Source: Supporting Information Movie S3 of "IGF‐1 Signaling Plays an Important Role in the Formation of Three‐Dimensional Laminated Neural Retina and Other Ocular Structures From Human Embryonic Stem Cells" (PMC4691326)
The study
The authors grow human embryonic stem cells (line H9) as floating embryoid bodies in three-dimensional suspension culture, in minimal medium with B27 and N2 supplements, and test how adding insulin-like growth factor 1 (IGF-1), or blocking its receptors, affects differentiation towards eye tissues.

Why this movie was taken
It follows the gross shape of one floating embryoid body in culture, probably from the IGF-1-treated group (5 ng/ml until day 37, then 10 ng/ml until day 90). Time-lapse capture used a BioStation CT. It appears to be a single panel of greyscale transmitted-light (phase) images, with no fluorescent marker; thick tissue looks dark and thin edges look lighter. No clock or scale bar is visible in the first and last frames, and the start day, end day and frame interval are not stated. About 54 of the 337 frames are distinct. Overall image brightness differs between the first and last frames.

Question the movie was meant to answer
How do the size, outline and edge tissue of this embryoid body change, if at all, during culture?

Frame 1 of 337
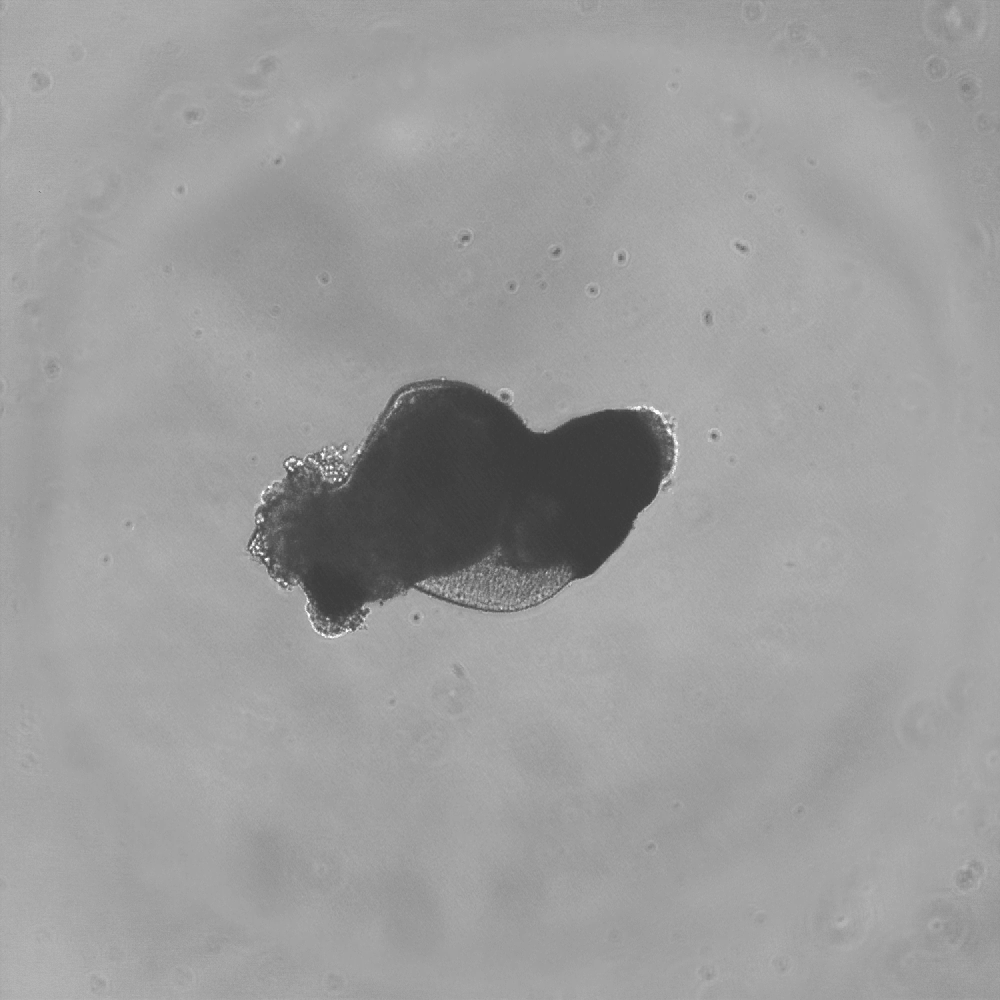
An embryoid body is a ball of human embryonic stem cells whose descendants sort themselves into tissues without a scaffold. In minimal medium with B27 and N2, such cells tend towards neural fates, and in other organoid work neuroepithelium forms polarized sheets that can bulge into vesicles or cups resembling the early eye. IGF-1 acts mainly through the IGF-1 receptor, driving PI3K–Akt and MAPK signalling that supports survival and growth; in frog embryos, IGF signalling also promotes head and eye formation. The filming asks whether this body, probably IGF-1-treated, grows or reshapes its outline and edge tissue.

The body has already lost its spherical form: two thick lobes meet at a cleft, too dense to transmit much light. A smooth rim with a double contour follows the larger lobe, suggesting an organized epithelium. Between the lobes, on the side opposite the cleft, a thin translucent tissue bulges behind a taut, smooth border, probably a fluid-filled vesicle or cyst. At the far end of the larger lobe the tissue is ragged, with loosely attached round cells that may be dying or shedding. Without markers, none of these parts can be called retina or another eye tissue.

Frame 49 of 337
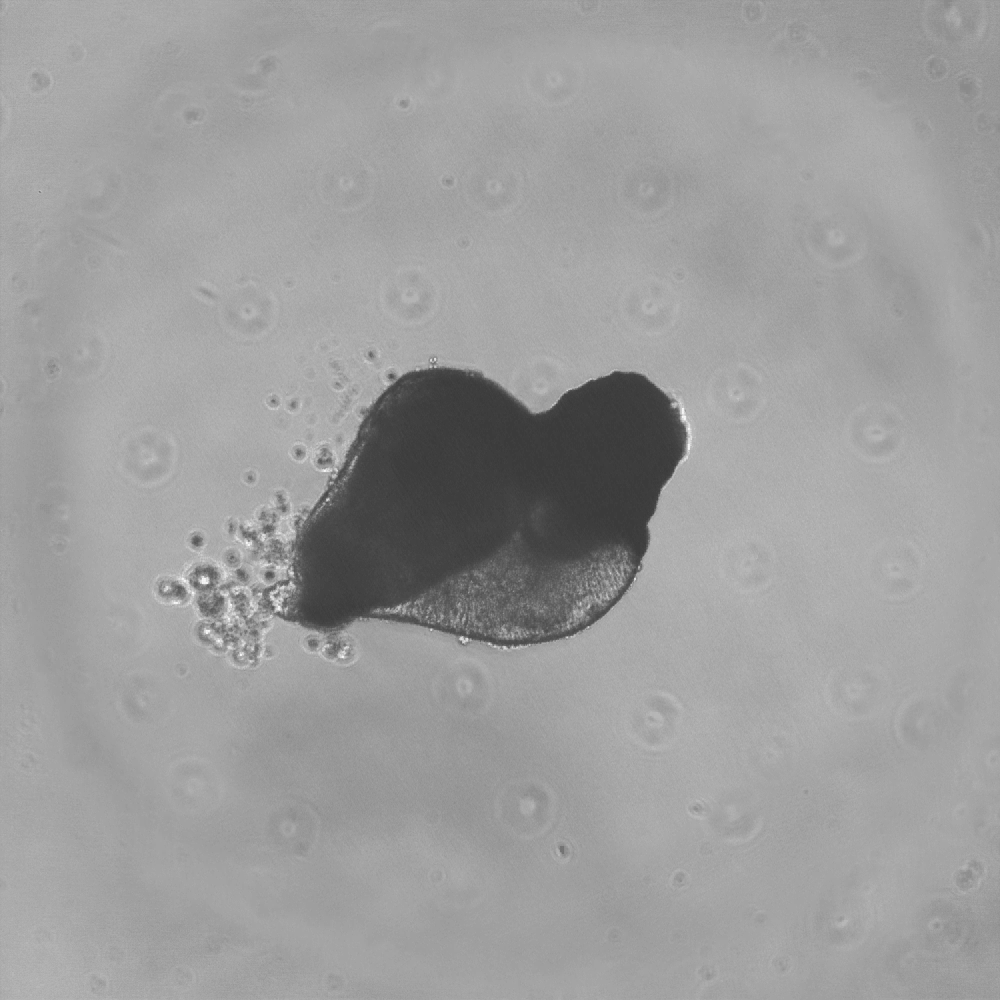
The embryoid body sheds its disordered end while its organized tissue expands. The ragged tissue breaks into rounded cells and clumps, which change position from frame to frame and so are no longer firmly held. This confirms the shedding suspected earlier. Loss of adhesion and apoptosis probably drive it, though death is not shown directly. Much of the debris is displaced in a few abrupt steps, so handling or fluid movement helped to detach it. The larger lobe now ends in a compact, tapered tip, with the smooth rim reaching almost to it; the epithelium either spread over the exposed surface or was uncovered as debris fell away.

The translucent bulge deepens by about 60% and its visible area grows to about two and a half times, mainly because it extends along both lobes, while its border stays smooth and taut. An epithelium pumping ions inward, with water following, could inflate it, while cell division adds wall. Part of the gain comes in the same abrupt steps, when the body may also have turned, but the border advances between them too. The cleft persists, so the two lobes have not merged. IGF-1 could support this growth, but one body without a control cannot show that.

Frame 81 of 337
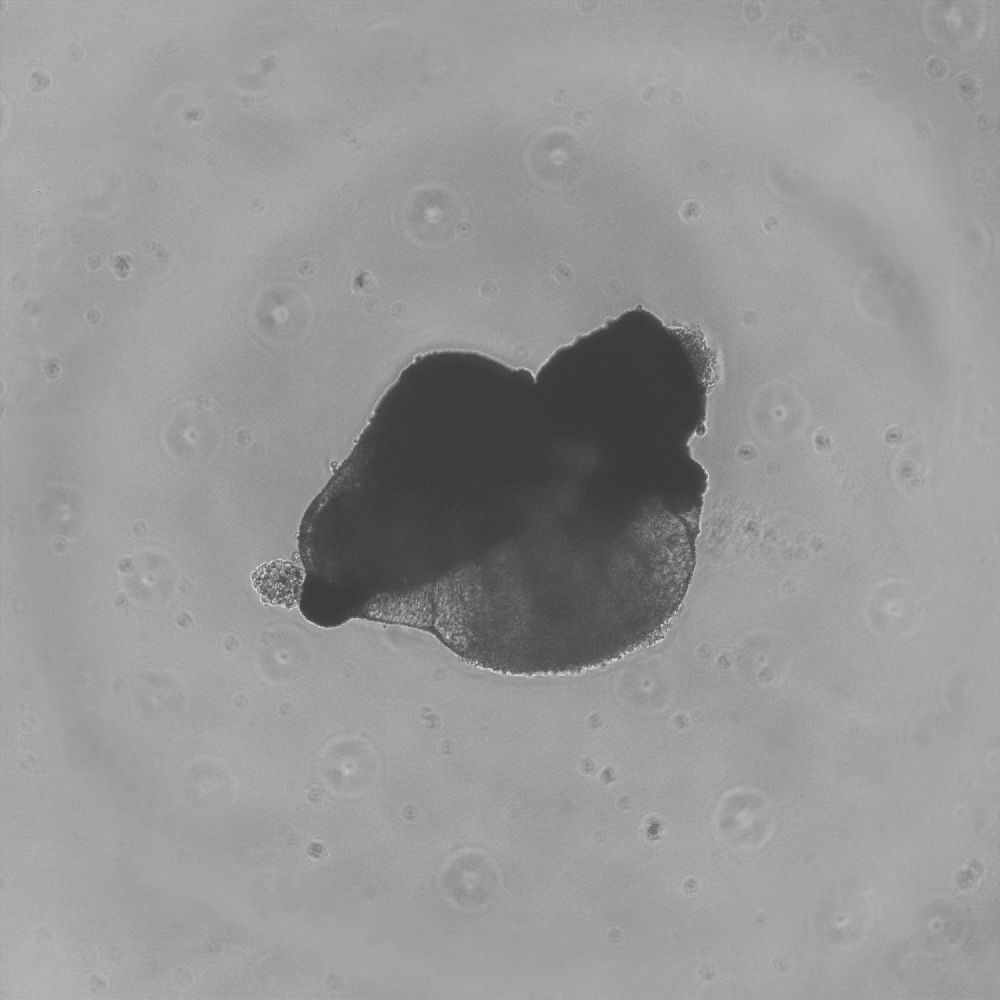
The vesicle keeps growing and now looks subdivided. Thin dark walls cross the translucent tissue near the tapered tip and beside the smaller lobe, and the outer border dents where the first wall meets it. This suggests adjoining cysts or a folded epithelium rather than one simple sac. Its middle transmits less light than before, so it probably has a thicker wall, more cells or a deeper bulge.

Most of this appears in one jump, when the body's projected area rises by about a fifth, together with a sharper cleft, a new side notch and the replacement of most loose cells around the body. A recording gap or medium change with some rotation is therefore likely, and the jump gives no growth rate. Afterwards the projected area rises by 3–4% per recorded image and the vesicle border advances steadily outward while the lobes hold their arrangement, which better supports real expansion by fluid secretion and proliferation. A compact clump of rounded cells sits at the tip, and the thin granular fringe that the smaller lobe already carried is now a thicker patch, so cell loss may not be confined to one end.

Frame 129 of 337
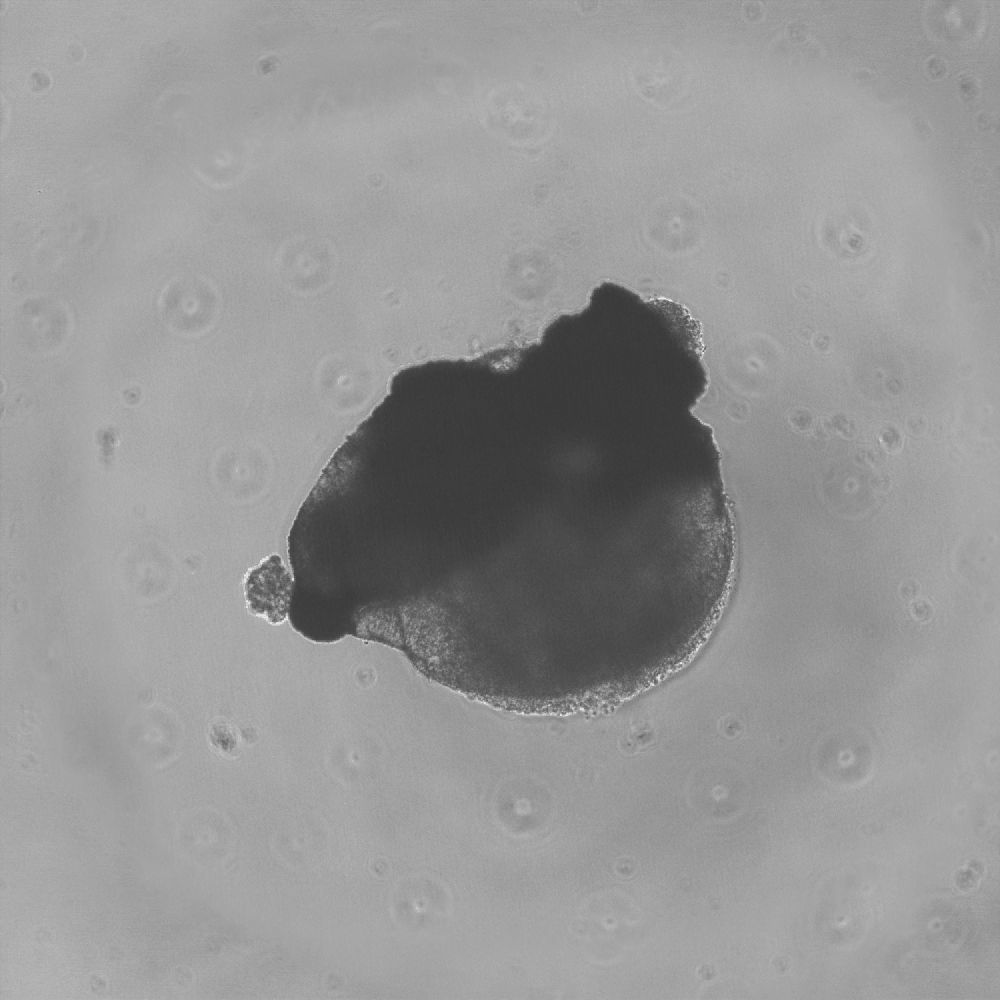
The vesicle continues to inflate, and its outer face gains a coat of rounded cells. The body rolls twice, abruptly: the side notch and knob-like tip vanish or flatten, then both return. In this similar view the vesicle border lies clearly further out, both away from the lobes and beside the smaller lobe. This supports real growth, and the slow advance between the rolls agrees. The vesicle's middle also transmits less light, as expected of a deeper or more cellular structure. Fluid secretion and wall proliferation remain the probable causes.

The granular coat thickens gradually and survives the second roll, so its cells are at least loosely attached. They may be extruded from the stretching epithelium or be debris that stuck; nothing shows whether they are dying. The dividing wall near the tip persists, supporting a true partition or fold.

The cleft is now shallower and holds a small translucent patch, perhaps new tissue bridging the lobes, although residual tilt could produce the same look.

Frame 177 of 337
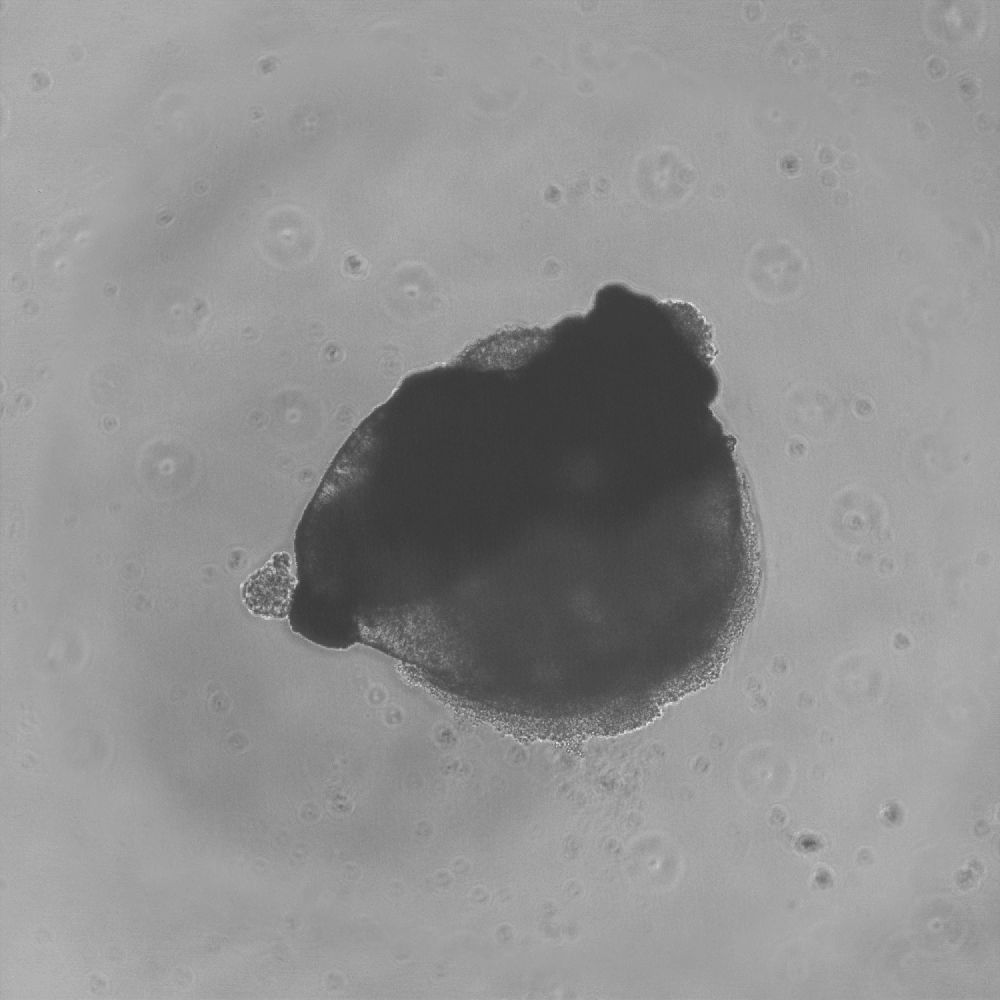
The embryoid body now grows mainly at its edges. A new translucent dome fills the cleft: the small patch there rises steadily until it bulges past the shoulders of both lobes, so tilt alone no longer explains it. Its rounded, granular profile suggests proliferating tissue or a second small cyst bridging the lobes.

The vesicle's granular coat roughly doubles in thickness and spreads toward the tapered tip, while the vesicle wall beneath advances only modestly. Its outer face turns ragged, and loose round cells gather just beyond it late in the interval, probably shed from it. Cell extrusion, local division or trapped debris could each build such a layer, and whether its cells are alive is unknown.

Partway through, the floating cells are replaced and the body shifts slightly, probably through handling. That step exaggerates the growth, but the dome and coat were enlarging beforehand. The lobes and tip clump hardly change, so growth is regional.

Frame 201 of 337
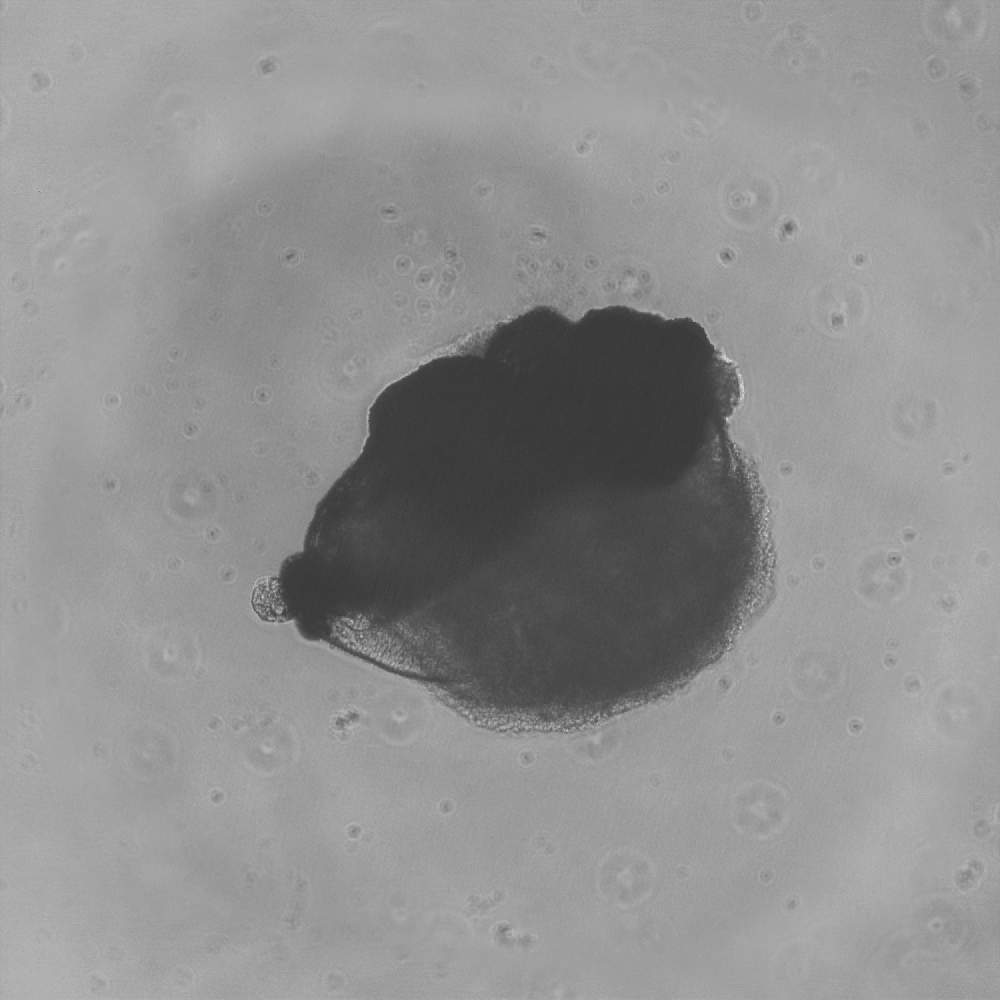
The embryoid body rolls abruptly early in this interval, probably during handling, since the floating cells are rearranged at the same step. It returns to the side it showed for a time after frame 81, around frames 97–121, in which the dense tissue forms at least three rounded lobes, so the two-lobe description was too simple. Such lobes could be separately growing neuroepithelial domains, but nothing here identifies them.

The repeated view makes a fair comparison with frame 121 possible. The body's projected area is now about 17% larger, chiefly because the vesicle and its coat reach further out, so the enlargement in between was real and not a product of turning.

The cleft dome is reduced to a low granular strip, so its prominence depends on viewing angle. Yet the same cleft was bare in this view at frame 121, which supports new tissue or cells there. After the roll, the body holds still and this strip slowly thickens and creeps along the neighbouring lobe's shoulder, which fits local growth or cell accumulation. Loose round cells also gather beside the lobes, suggesting continued shedding, although drift could bring them in.

The projected area rises only about 2% after the roll. The coat remains attached, and a taut, dark-edged pocket near the tip, already hinted at in the earlier view, supports the idea of a folded or partitioned wall.

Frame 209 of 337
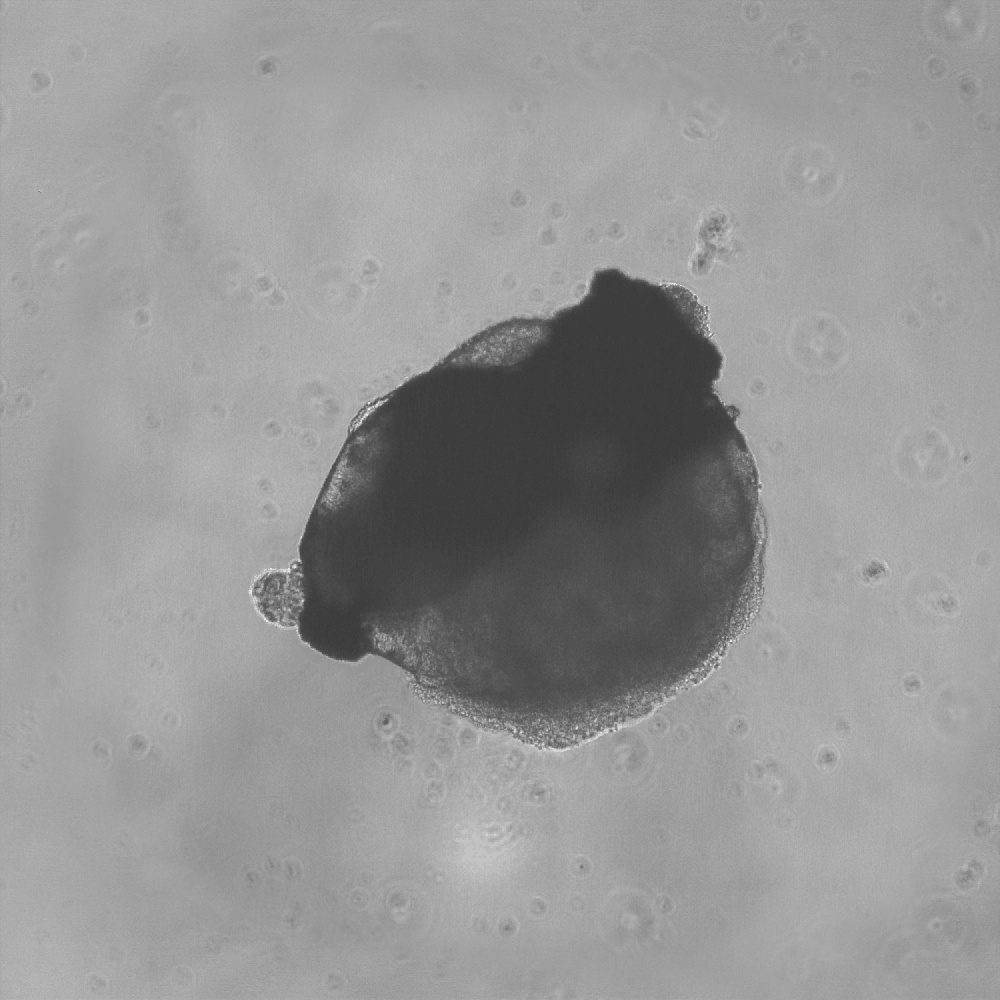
The embryoid body rolls back to almost the same position it held at frame 177, so its structures can be compared directly across the interruption. The side notch, the knob-like tip, the translucent dome in the cleft and the light patch along the flank toward the tip all return. The cleft dome was therefore hidden, not lost. Its lens-shaped outline and smooth, dark, taut border make a bounded cyst likelier than loose cell accumulation. The flank pocket was also present in this view before and now looks clearer beneath its thin border. Epithelial sheets of this kind could hold fluid or loose tissue against the dense core, as the vesicle wall probably does.

The body's projected area is only about 2% larger than at frame 177, so whole-body growth has slowed, although its tissues remain intact. A thin, granular, blister-like strip lies outside the flank wall and was absent in the earlier view; it may be attached cells or a lifted layer.

Most free cells are rearranged and the lobes' profiles change together, so handling probably turned the body. The vesicle's granular coat and the small clump at the tip stay attached despite the disturbance, so both are more than settled debris.

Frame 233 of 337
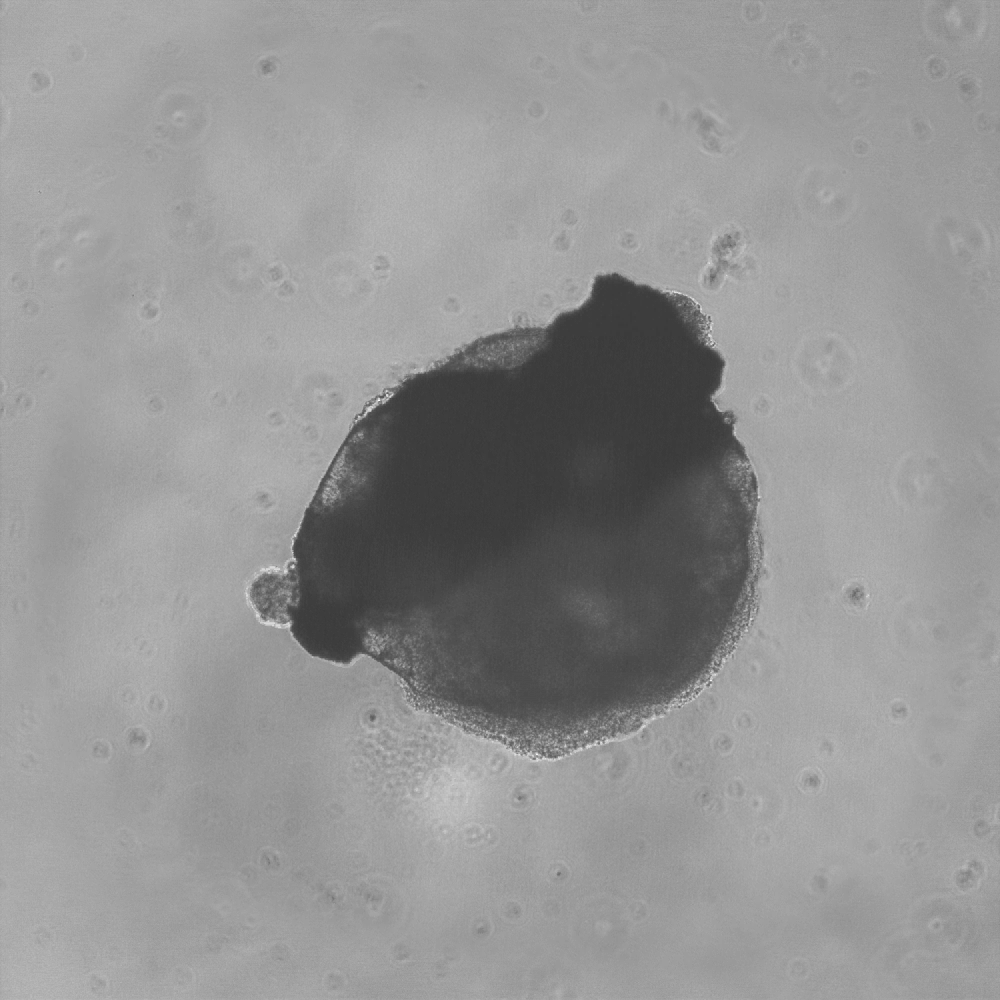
The embryoid body is probably still shedding cells, while its tissues keep their arrangement. A cobbled patch of round cells builds up just beyond the vesicle, near the tapered tip. It is first distinct early in the interval and then becomes more crowded. The patch is out of focus, so these cells lie at another depth, probably settled beneath the body. Extrusion from the granular coat could supply them, but drifting debris or local division could too, and the coat does not thin noticeably.

The vesicle border moves outward only slightly, little more than the body's own drift, so inflation is slow at best. A lighter area gradually appears within the vesicle, perhaps where its wall is thinning or fluid is collecting, although a small tilt could also shorten the light path.

The lens-shaped pocket between the lobes becomes shallower and less translucent, and loose cells fringe its border. Slight fluid loss, cell accumulation or tilt could explain this; it is not expanding like a steadily inflating cyst.

